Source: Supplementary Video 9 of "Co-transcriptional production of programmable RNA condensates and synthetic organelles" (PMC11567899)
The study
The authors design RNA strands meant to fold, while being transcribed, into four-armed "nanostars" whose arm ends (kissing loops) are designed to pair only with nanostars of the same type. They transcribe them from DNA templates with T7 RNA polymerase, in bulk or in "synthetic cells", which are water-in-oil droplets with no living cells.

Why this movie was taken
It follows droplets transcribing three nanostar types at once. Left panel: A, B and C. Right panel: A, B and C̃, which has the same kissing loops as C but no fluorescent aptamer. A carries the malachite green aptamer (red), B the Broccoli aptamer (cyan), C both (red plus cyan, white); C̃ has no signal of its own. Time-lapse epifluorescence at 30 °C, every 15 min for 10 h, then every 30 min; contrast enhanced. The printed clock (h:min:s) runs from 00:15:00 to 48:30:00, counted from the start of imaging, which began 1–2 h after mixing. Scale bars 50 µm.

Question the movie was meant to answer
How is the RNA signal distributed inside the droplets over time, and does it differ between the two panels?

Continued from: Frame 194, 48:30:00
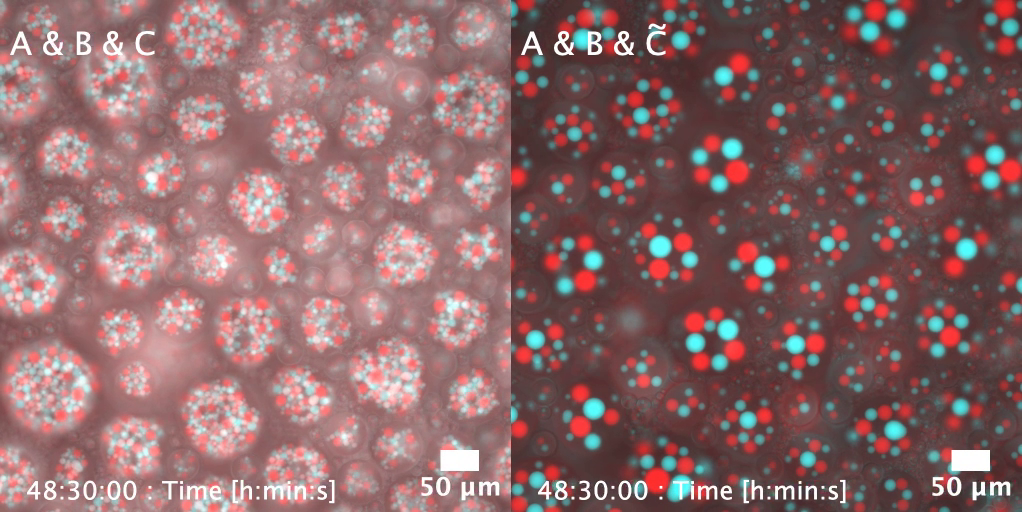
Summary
Inside each cell-free droplet, T7 RNA polymerase transcribes RNA that folds into nanostars, and reversible kissing loops link like stars into condensates. Little signal was present at 00:15. By about 01:00 Broccoli-bearing RNA had condensed, as a branched mesh with C and as separate bodies with C̃. Droplets making C alone form the same mesh, so it is probably mainly C's network.

The C̃ droplets' B bodies rounded by about 01:45, so surface tension could reshape their network. A became hintingly visible at 03:30 and clearly separate by 08:15 to 14:30. B's Broccoli signal levelled off by about 11:30, and fusion then dominated: A merged with A and B with B, while A and B touched without blending. Merging bodies 26 to 30 µm wide lost their elongation with time constants of about 35 to 50 minutes, similar for A and B and unchanged from 24 to 46 hours. Mergers became rarer, so late coarsening was limited by contact rather than hardening.

With labelled C, the mesh became granular and kept its layout. Dual-signal grains were hinted at from 14:30 to 20:30 and distinct by 38:30 to 48:30. Malachite green rose throughout while Broccoli fell only slightly, so late brightness does not measure RNA amount.

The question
Largely answered. RNA signal starts diffuse, condenses, then sorts by nanostar type. In the C̃ droplets the answer is clear: A and B occupy separate, touching, rounded bodies that become fewer and larger (14:30, 32:30, 48:30). C̃ itself is never seen; the unlit gaps fit it but could be solution.

In the A, B and C droplets, a Broccoli mesh (03:30) becomes many small grains, some malachite green, some Broccoli and some dual-signal (32:30, 48:30). By the end about half of the Broccoli-bright grains carry extra malachite green, against essentially none in the C̃ droplets, so rising background does not explain them. Three phases are the best reading, although crowding in depth leaves C less certain than A and B. The panels therefore differ in domain size, texture and coarsening, not only in C's visibility.

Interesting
First, C droplets stay fine-grained while C̃ droplets coarsen, although the loops match. C alone is also slow: many of its condensates are still lobed at 48:30, when A and B alone are round. C's slow network is therefore the likeliest cause, perhaps trapping A and B within it. Whether its two aptamers or its abundance makes it slow is a guess; droplets making C̃ alone, with matched RNA yields and fusion times, would test this.

Second, malachite green lags Broccoli by many hours. C alone shows the same lag with both aptamers on one strand (by 08:15, about a quarter of final malachite green but nine-tenths of final Broccoli), so late RNA synthesis does not explain it. Bulk A, B and C shows no such lag, so something about the droplets, such as dye lost to or returning from the oil, may matter. Confident of the lag, guessing at the cause; adding dye to pre-made condensates in droplets would test it.

Third, A and B bodies stay clustered and can ring an unlit space. In droplets making only A and B, larger droplets mostly end with one A touching one B and no ringed gap, which supports hidden C̃ as a spacer, but those droplets are smaller and sedimentation could also gather bodies. A general RNA stain with confocal sections in size-matched droplets would test it.

